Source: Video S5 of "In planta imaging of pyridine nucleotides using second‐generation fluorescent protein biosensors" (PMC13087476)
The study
The authors make Arabidopsis lines carrying fluorescent sensors for NADPH or the NADH/NAD+ ratio in the cytosol or plastids, and test them in several tissues on several instruments.

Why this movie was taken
It tests one sensor in a growing root hair of a living seedling kept in a microfluidic device. The NADPH sensor mCherry-iNAP1 is targeted to the plastid stroma (35S promoter), so the labelled bodies are plastids. Three stacked panels show the same field: top, 405 nm excitation (sensor, emission about 520 nm), green; middle, 561 nm excitation (mCherry reference, about 610 nm), red; bottom, 405/561 ratio in pseudocolour, scale 0.26 to 0.57, where blue/black is low and red/white is high NADPH. The caption swaps red and green; the frame labels are followed here. Spinning disk z-stacks (14-17 slices, 1.5 µm apart) were taken every 2 s; clock 00:00 to 10:00 (min:s). Scale bar 10 µm. The sensor's identity comes from the caption; no frame label names it.

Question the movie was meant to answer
Can this sensor be followed in individual plastids of a root hair, and what do plastid position and ratio do over time?

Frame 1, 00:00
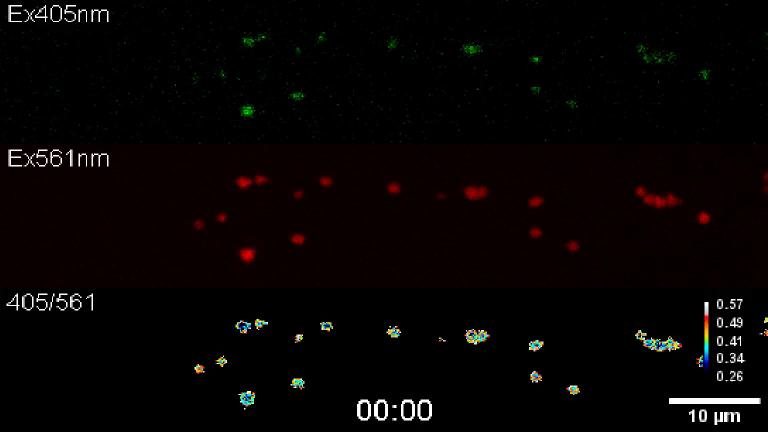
A root hair is a single tip-growing epidermal cell, and the sensor here marks its plastids, which are non-photosynthetic. Without light reactions, root plastids are known to make NADPH largely through the oxidative pentose phosphate pathway (PMC13646676), and to spend it on nitrite assimilation, fatty acid synthesis and glutathione reduction. In root hairs generally, myosins carry organelles along actin cables through thin cytoplasm around a large vacuole. NADPH binding to iNAP1 raises its 405 nm-excited emission, while mCherry corrects for sensor amount and plastid thickness, so the ratio can be followed as each plastid moves.

At the start, the hair holds roughly twenty plastids, about 1–2 µm across, some solitary and some in contact, including a chain of about four. Averaged over the opening frames, faint 405 nm background, probably from wall or cytoplasm, outlines the cell: a rounded apex and side walls about 10 µm apart. Many plastids lie along two tracks roughly 8 µm apart, just inside those walls, which fits cortical cytoplasm flanking an unlabelled vacuole. The plastid-free end is the apical side, but most of its empty 20 µm is outside the cell: the foremost plastids sit only about 3 µm behind the apex.

Plastid ratios run from about 0.31 to 0.50, half of them between 0.38 and 0.44. Brighter plastids read lowest and dimmer ones highest, so this spread, like the speckling and high-ratio rims, probably reflects the weak 405 nm signal rather than real NADPH differences. One frame cannot show which plastids are moving.

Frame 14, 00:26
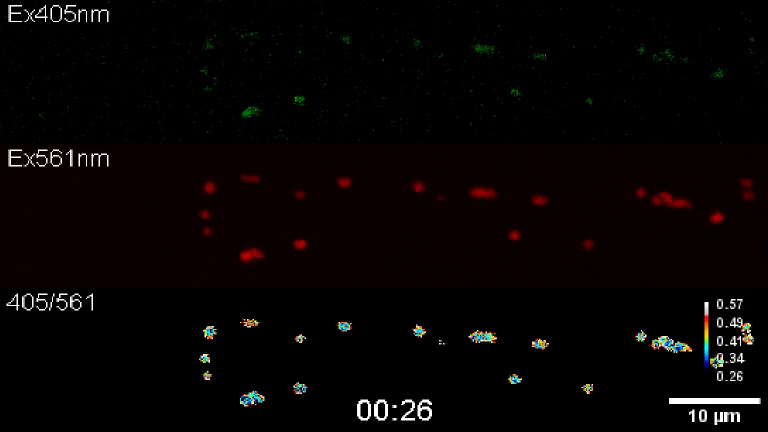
Individual plastids are being moved independently and in opposite directions, while several neighbours stay put. A bright plastid near the plastid-free end travels about 3.5 µm toward it within roughly 12 s, then slows. Another on the same side moves about 2 µm the other way in 8 s and stops, while a third starts mainly after 18 s. Such starts, stops and opposing runs fit intermittent transport, probably by myosin on actin, better than bulk cytoplasmic flow, though neither is labelled. At about 0.3 µm/s, these runs are slower than the micrometres per second of fast streaming in other plant cells.

Three plastids now form a row across the end of the populated region, perhaps marking where the tracks or subapical cytoplasm change. The chain opens a gap, and a large round plastid becomes elongated, by stretching or by two overlapping plastids separating.

No sustained ratio change accompanies movement; differences remain within pixel noise, so stromal NADPH appears roughly steady.

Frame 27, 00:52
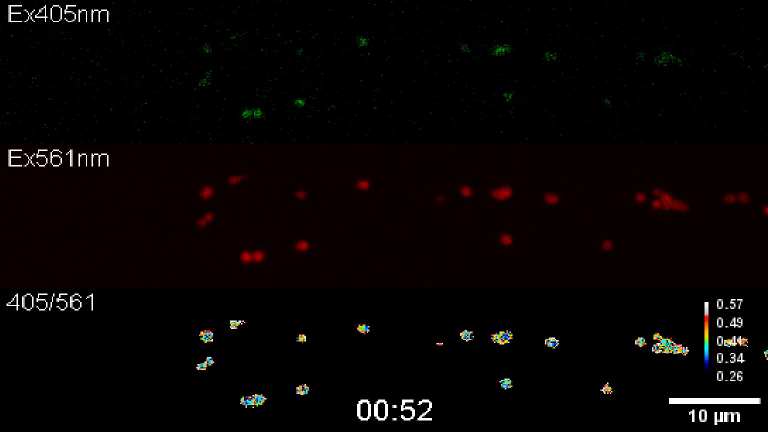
Plastids now run in both directions, and the fastest one is heading toward the plastid-free end. A small dim plastid comes in from the shank and travels about 10 µm that way, reaching about 0.5 µm/s after 00:32, then slows as it meets the cluster. A bright plastid just beyond the cluster leaves the opposite way, covering about 5 µm at up to 0.4 µm/s. On the upper track, another moves about 5 µm away from the plastid-free end at roughly 0.2 µm/s, mostly after 00:30, and passes a small dim plastid that stays put. Others shift 1–2 µm either way. A stationary plastid beside a moving one argues against sample drift or uniform flow, and fits selective myosin attachment to actin, though crowding or tethering could also hold it.

Contacts between plastids also change. The large elongated body near the plastid-free end now resolves into two touching round bodies, favouring two plastids over simple stretching; late division remains possible. Farther along, a two-lobed body draws together into a compact one, probably two plastids overlapping. Two members of the end row move into contact.

Ratios stay intermediate and noisy in moving and stationary plastids alike, giving no sign that transport alters stromal NADPH.

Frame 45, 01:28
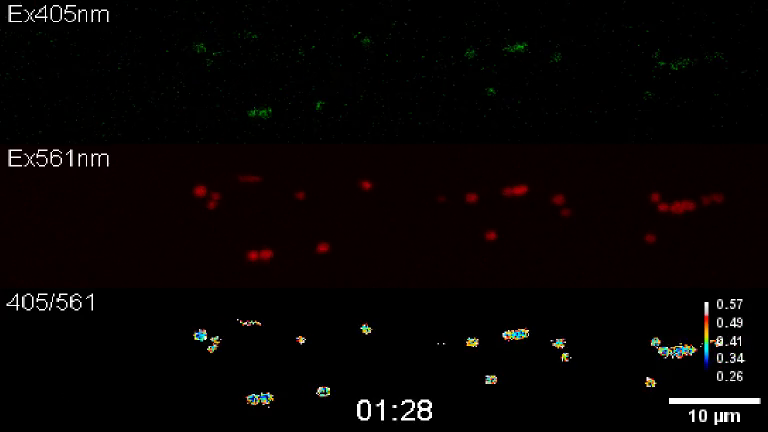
Plastid transport remains bidirectional, and contacts between plastids prove brief. The dim plastid that met the cluster emerges at its edge by 01:04 and continues about 7 µm toward the plastid-free end. It slows midway, then speeds up to about 0.5 µm/s, and is still moving as it draws level with a nearly stationary neighbour. On the opposite side another moves almost 5 µm the other way, fastest at first, while a third drifts back about 2 µm. Such changes of pace fit intermittent engagement with actin, probably through myosin.

The two-lobed body separates by 01:04 and closes again by 01:16, supporting two touching plastids rather than fusion. The cluster loosens into a row. Near the plastid-free end, two small plastids move about 2 µm to join the bright one, so the earlier row was transient and probably not a fixed boundary.

The traveller's sparse, high ratio pixels come with its very weak signal, so they are not evidence of raised NADPH; brighter plastids show no sustained change.

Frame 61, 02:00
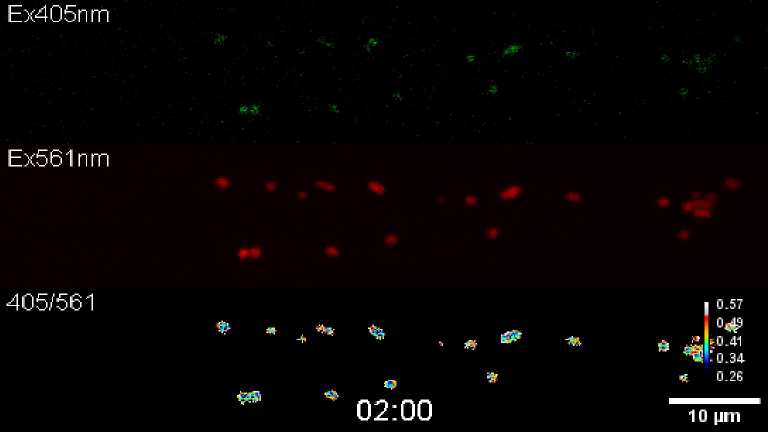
Long-range transport now carries plastids past one another in both directions, with the fastest runs so far. A small plastid passes its upper-track neighbour and travels about 19 µm toward the plastid-free end, crossing to the lower track. It slows while overlapping a stationary plastid near 01:44, then accelerates to about 1 µm/s by 02:00. Identity is uncertain through that overlap, but the crossing shows the tracks are not isolated lanes, probably because cytoplasm wraps around the vacuole or bridges it.

The two small plastids that had joined the bright one depart the other way: one stops after about 6 µm, and the other apparently speeds up to overlap a plastid farther along. A dim elongated plastid goes about 8 µm, mostly before 01:44. These runs exceed the earlier 0.2–0.5 µm/s, so that range was not a speed limit. In other Arabidopsis root hairs, mitochondria within 30 µm of the apex average about 0.6 µm/s on actin (PMC2694364), so 1 µm/s is plausible for motor-driven transport. Selective movement past stationary neighbours still favours myosin on actin.

The fast plastids' ratios stay intermediate within the noise, with no sign that stromal NADPH follows speed or position.

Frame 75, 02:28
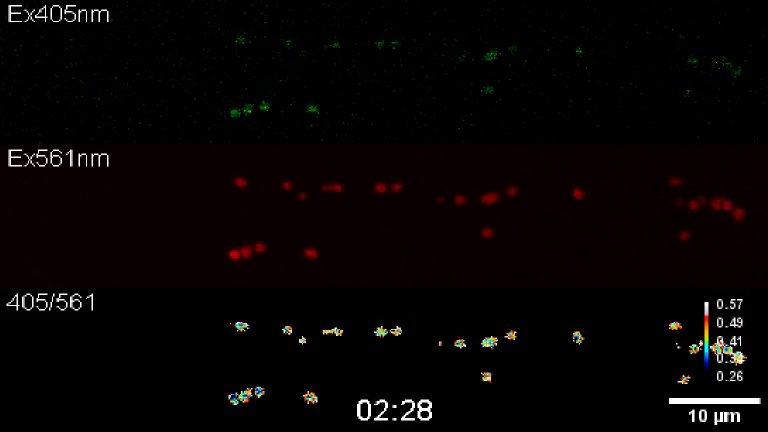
Plastid clusters are loosening while the fast traveller's run continues as a relay or a pass. That plastid slows from about 0.65 µm/s just after 02:00 to about 0.3 µm/s, then overlaps a slower one on its track near 02:14. One plastid emerges from the overlap and joins the pair nearest the plastid-free end. Whether the traveller passed or stopped as its neighbour left cannot be told, but the slowing and handover fit changing myosin engagement or local crowding.

On the upper track, the elongated body resolves by 02:04 into two plastids, supporting the earlier overlap, and another splits into two by 02:28.

The far cluster spreads into a row, some members moving about 4 µm away from the plastid-free end. Beside it, another plastid runs about 6 µm the opposite way, mostly before 02:10, then nearly stops. Opposed movement this close argues against a single local flow.

Ratios fluctuate between frames without a sustained shift, so clustering and separation show no detectable link to stromal NADPH.

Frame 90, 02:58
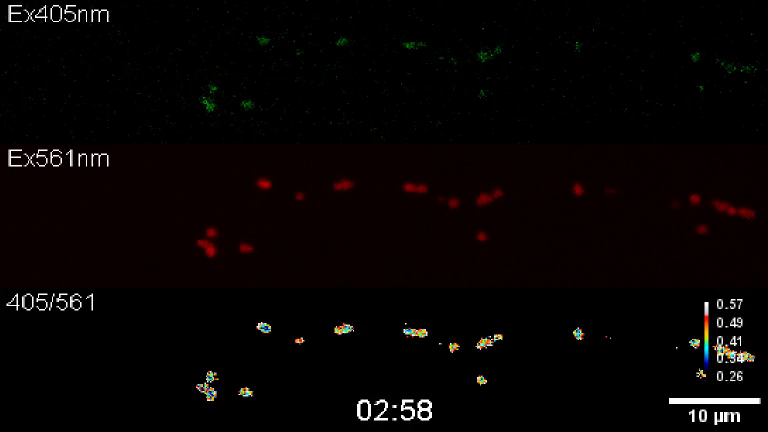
Plastids nearest the plastid-free end now move in opposite directions on the two tracks, a locally loop-like pattern. On the lower track, the row of three advances 3–6 µm toward that end and packs into a compact triangle 3–5 µm behind the apex; the plastid behind follows for about 7 µm, peaking near 0.4 µm/s before slowing sharply. This advance is transport, not tip growth: the faint 405 nm outline of the apex has not moved since the opening minutes, and in other work wild-type Arabidopsis hairs extend only about 1–2 µm per minute (PMC3792037).

On the upper track, several plastids travel 2–4.5 µm the other way. One runs about 0.3 µm/s, passes a dim plastid that hardly moves, and joins the elongated pair ahead. Farther along, another comes about 7 µm toward the plastid-free end in steps, so circulation is not uniform, and selective myosin transport on differently oriented actin cables remains likely.

That last plastid fades in mCherry as well, probably by leaving the imaged depth, so its sparse ratio pixels say nothing about NADPH. Elsewhere, ratios show no sustained shift.

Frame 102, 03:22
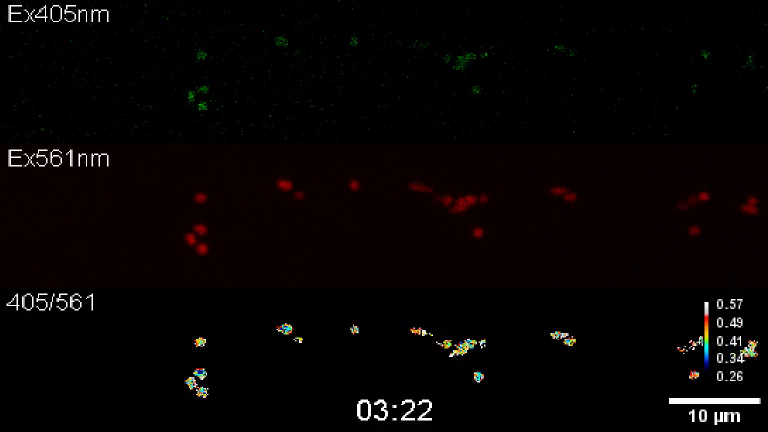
The loop-like traffic near the plastid-free end now gains a turning step: one plastid leaves the packed triangle on the lower track and crosses about 4 µm to near upper-track level, fastest (about 0.25 µm/s) after 03:10. Its follower covers about 5 µm, with a final burst near 0.5 µm/s, and takes the vacated place, so the cluster persists while its members change. This probably reflects actin cables curving through subapical cytoplasm, although two members barely move.

On the upper track, the body between the leading plastid and the elongated pair separates; a dim, stretched plastid runs about 7 µm away at roughly 0.3 µm/s, leaving a compact partner. Brief stretching, a stromule or overlap could explain the link between them. The pair ahead meets plastids coming the other way and forms a crowded group, suggesting converging transport and local congestion.

Farther along, a faint plastid, probably the one that faded, regains mCherry, supporting a change in depth. Ratios flicker without sustained change during crossing or crowding.

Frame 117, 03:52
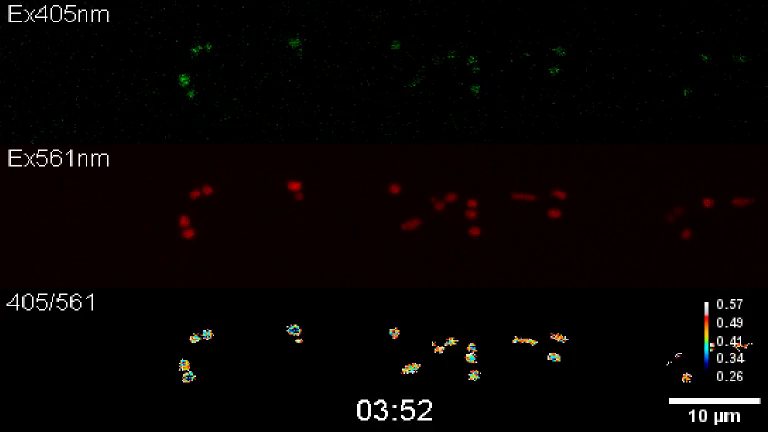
The crowded group on the upper track disperses as its plastids travel in opposite directions. The dim, stretched plastid passes through it, covering about 11 µm away from the plastid-free end, peaking near 0.5 µm/s. Its elongation persists, favouring a genuinely elongated plastid over brief stretching or overlap. A compact plastid leaves the same way after 03:28 and meets one coming back near 03:42. They apparently pass, although identities could swap there; the returning one speeds up to about 0.6 µm/s. A larger body drifts toward the lower track. Crowding was therefore temporary, probably because neighbours engage differently oriented actin cables.

Nearest the plastid-free end, a second plastid leaves the triangle and crosses about 4 µm, mostly by 03:32, then stops behind the first. This repeat strengthens the case for a turning route there. Another starts only after 03:36 and halts after about 4 µm, fitting intermittent myosin engagement.

Dim plastids tend to read high, probably from noise; brighter ones show no sustained ratio change.

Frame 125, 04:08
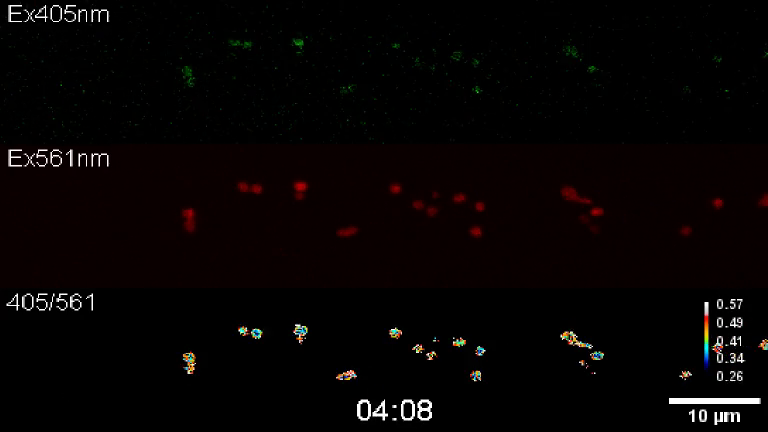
The plastids near the plastid-free end now run a fuller loop: the two that crossed to the upper track travel about 5 µm away together, idling until about 04:00, then speeding up to roughly 0.6 µm/s or more. On the lower track, an elongated plastid runs about 7 µm the opposite way at a steady 0.5 µm/s, after earlier drifting down from the upper-track crowd. Two plastids left on the turning route overlap, then reopen, while several others barely move, so this remains selective transport, probably by myosin on oppositely oriented actin cables.

Farther along, the thin plastid overlaps the compact one ahead. Its tail reappears on the far side, so it probably slides past. A very faint plastid runs about 9 µm toward the plastid-free end against this traffic, probably at another depth.

The ratios flicker without a sustained shift, so coordinated departure shows no detectable change in stromal NADPH.

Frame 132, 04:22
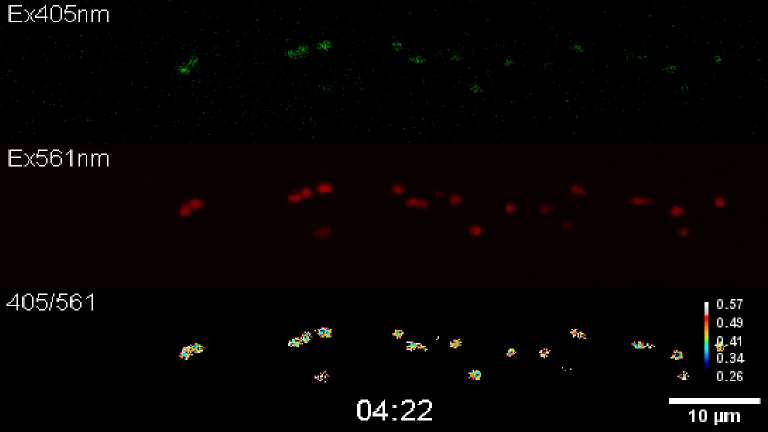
Traffic away from the plastid-free end continues on the upper track, with moving plastids passing parked ones. The pair that left the turning route covers about 5.5 µm at a steady 0.4 µm/s and overlaps a small dim plastid that has hardly moved, closing on the bright one ahead, which stops after about 3 µm. This fits myosin acting on individual plastids, with a shared cable probably guiding the pair. The two still on the turning route pivot about each other after 04:16 without leaving.

Farther along, the thin plastid pulls clear of the nearly stationary round one, keeping its shape over about 6 µm; this supports the earlier reading that it was sliding past. A compact plastid ahead runs about 9 µm, peaking near 1 µm/s after 04:16, while two dim ones move 3–4 µm the opposite way.

The lower-track elongated plastid slows and dims in mCherry, probably changing depth, so its sparse high ratios are not evidence of more NADPH. Brighter plastids show no sustained shift.

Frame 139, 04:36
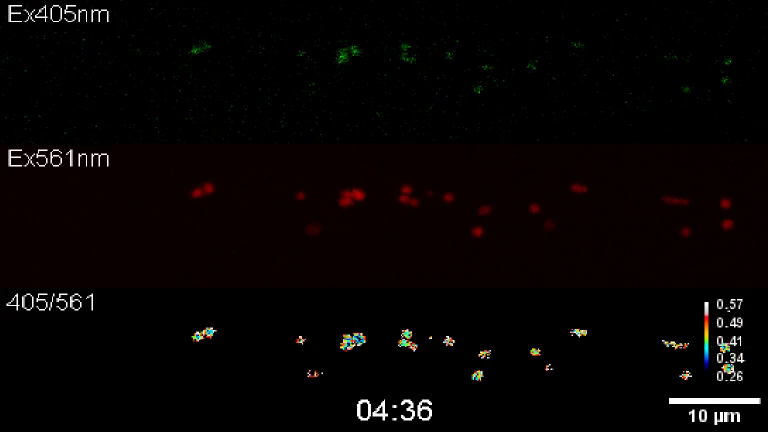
The turning route near the plastid-free end is used again: the two plastids left there stop pivoting and cross together, about 2.3 µm at roughly 0.2 µm/s, to upper-track level. This repeat makes a persistent guiding path, probably curved actin cables, more likely than chance drift.

Ahead of them, the earlier pair pulls clear of the small dim plastid, which stays parked, and keeps about 0.4 µm/s until it packs against the bright one. That plastid has itself moved almost 4 µm, so slower movement in front probably causes the crowding.

Midway along, two plastids meet near 04:28 and apparently pass, the dimmer going about 6 µm toward the plastid-free end and the brighter almost 3 µm away; their mCherry difference favours passing over rebound. Farther along, a compact plastid runs about 6 µm while shifting to the lower track, slowing from about 0.7 µm/s.

The brightest plastid often reads lowest and dim ones highest, a probable intensity bias; no sustained NADPH change is evident.

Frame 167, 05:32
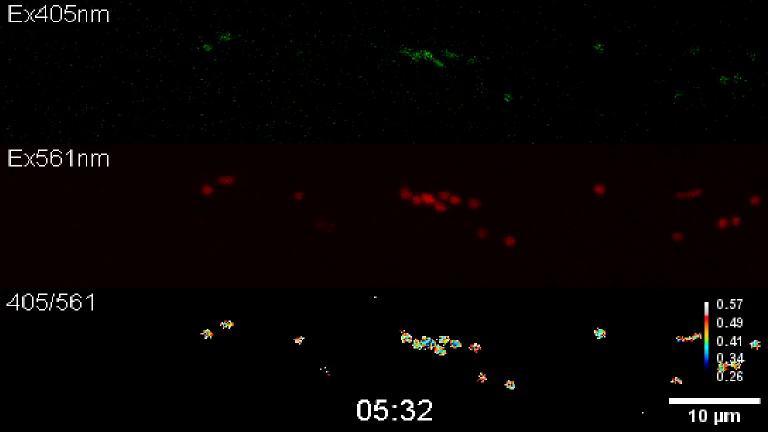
Crowding builds on the upper track as plastids transported away from the plastid-free end catch slower ones ahead. The packed trio advances about 7 µm, at roughly 0.2 µm/s until 04:54 and then more slowly once it meets the next group. By 05:32 the merged row reaches a plastid that has barely moved, so local obstruction may limit myosin-driven transport, although reduced motor engagement could also slow it.

Other routes stay open. A single plastid runs past a parked one at about 0.6 µm/s after 04:46 and apparently joins the far group. On the lower track a dim plastid travels about 7 µm toward the plastid-free end, passing a brighter one going the other way.

The pair on the turning route overlaps, goes about 2–3 µm, then drifts back nearly 2 µm after 04:54 and separates by 05:32, so that route does not enforce one-way traffic.

Ratios show no sustained shift with crowding, fast transport or reversal.

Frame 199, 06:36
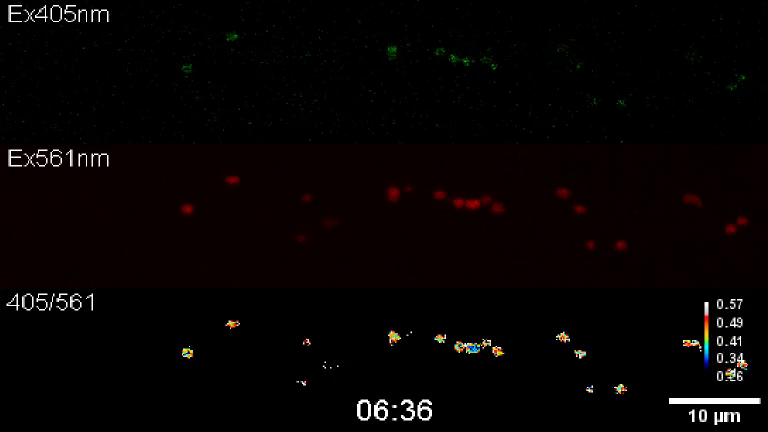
The crowded row on the upper track loosens from its front, so the blockage was temporary. One plastid sets off after 05:32, slips past its front neighbour around 05:54, and then runs about 10 µm farther from the plastid-free end, at roughly 0.25 µm/s with a burst near 0.45 µm/s around 06:20. It passes a second neighbour that had drifted 4 µm the other way and stopped. The tight cluster behind holds until about 06:26, then strings out as several members advance 1–2 µm and one stays. The two rearmost plastids drift back and apparently overlap. Individual departures fit renewed myosin engagement better than bulk flow.

Beneath this crowd, the dim lower-track plastid continues toward the plastid-free end, covering about 20 µm at 0.2–0.4 µm/s. The brighter one it had passed goes the opposite way, fastest (about 0.6 µm/s) after 05:54, and meets an oncoming plastid near 06:26. They probably pass, judging by mCherry brightness.

One turning-route plastid shifts about 3 µm toward the lower track, coming within about 2 µm of the apex.

The dim traveller's sparse ratios are unreliable; brighter plastids show no sustained NADPH change.

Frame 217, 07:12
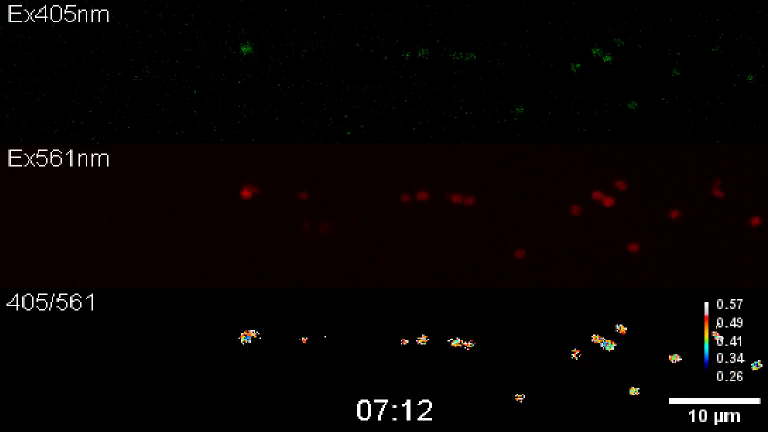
The upper-track jam now breaks up at its front, as individual plastids leave at different speeds and change order. The brightest one travels about 14 µm away from the plastid-free end, peaking near 0.65 µm/s after 06:48, and slows as it catches the plastid ahead. Near 06:54 it and its follower pass a slower neighbour that had been in front. Another member drifts back about 2 µm, so release is selective, probably through each plastid's own engagement with actin. Farther along, one plastid covers about 5 µm in 6 s, then nearly stops. The rear body reopens into two plastids, supporting the earlier overlap, and the small, long-parked dim one finally advances.

On the turning route, the lower plastid crosses to the upper track, fastest near 0.5 µm/s after 06:48, and overlaps its partner. A lower-track plastid goes about 8 µm the opposite way, slowing after 07:00.

The brightest plastid's low ratio, deepest around its overlap, fades by 07:12 and probably reflects intensity bias; no sustained NADPH change is evident.

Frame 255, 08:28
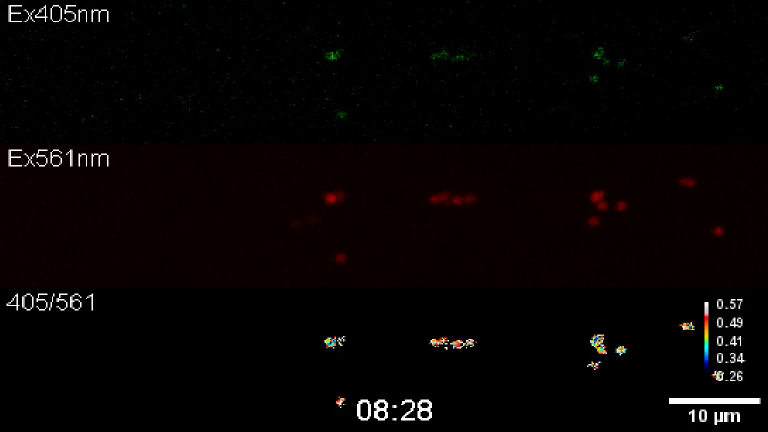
The turning region behind the apex now empties: both plastids on the turning route leave along the upper track. The dimmer goes first. The brighter sits until about 07:24, then runs about 9 µm at nearly 0.3 µm/s and slows after 07:50 among dim plastids, passing or overlapping at least one. Only a faint lower pair lags, drifting back about 1.5 µm. The foremost plastids are now more than 10 µm behind the apex. The faint 405 nm outline of the apex has stayed within about 0.5 µm since the second minute, so plastids withdrew from the tip; the tip did not grow away from them. Reduced transport toward the apex, actin reorganisation or an advancing vacuole could explain it.

On the lower track, one plastid covers about 20 µm toward that end, peaking near 0.5 µm/s before 07:42 and then slowing. Another goes about 9 µm the opposite way in two stages, half of it before 08:02 and most of the rest in the next 10 s, so transport stays bidirectional.

The upper row jams again as its two rear plastids close on two parked ones. Farther along, the brightest plastid and its companion swap order through an overlap, and a plastid returning about 6 µm, with one reversal, helps build a new cluster.

Ratios still flicker without a clear change, giving no sign that emptying or crowding alters stromal NADPH.

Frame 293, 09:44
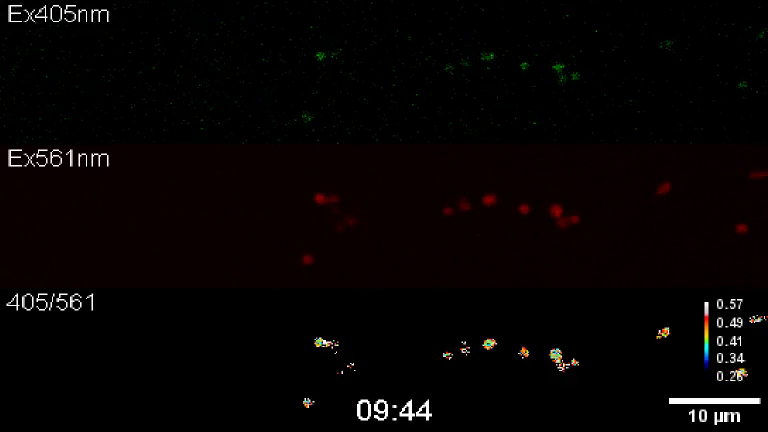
Plastid traffic slows and becomes mostly local, with the main runs at about 0.2–0.3 µm/s and only brief bursts near 0.4 µm/s. Near the plastid-free end, the faint lagging pair finally travels about 5 µm away at roughly 0.2 µm/s until 08:54, passing the parked bright plastid, then stops. A lower-track plastid goes almost 4 µm the opposite way over the same period and also halts. Their pauses leave the emptied region unfilled and fit loss of myosin engagement, or tethering.

Farther along, two groups converge. The upper row advances about 3 µm by 09:18, then spreads after 09:32, with its rear member going back nearly 2 µm. The far cluster tightens until 09:18, then loosens: one plastid runs about 7 µm toward the plastid-free end, mostly between 09:20 and 09:40, and the brightest follows for about 4 µm, while two others stop by 09:32. Selective release therefore still ends crowding.

Ratios flicker without a clear change, so slower transport shows no detectable link to stromal NADPH.

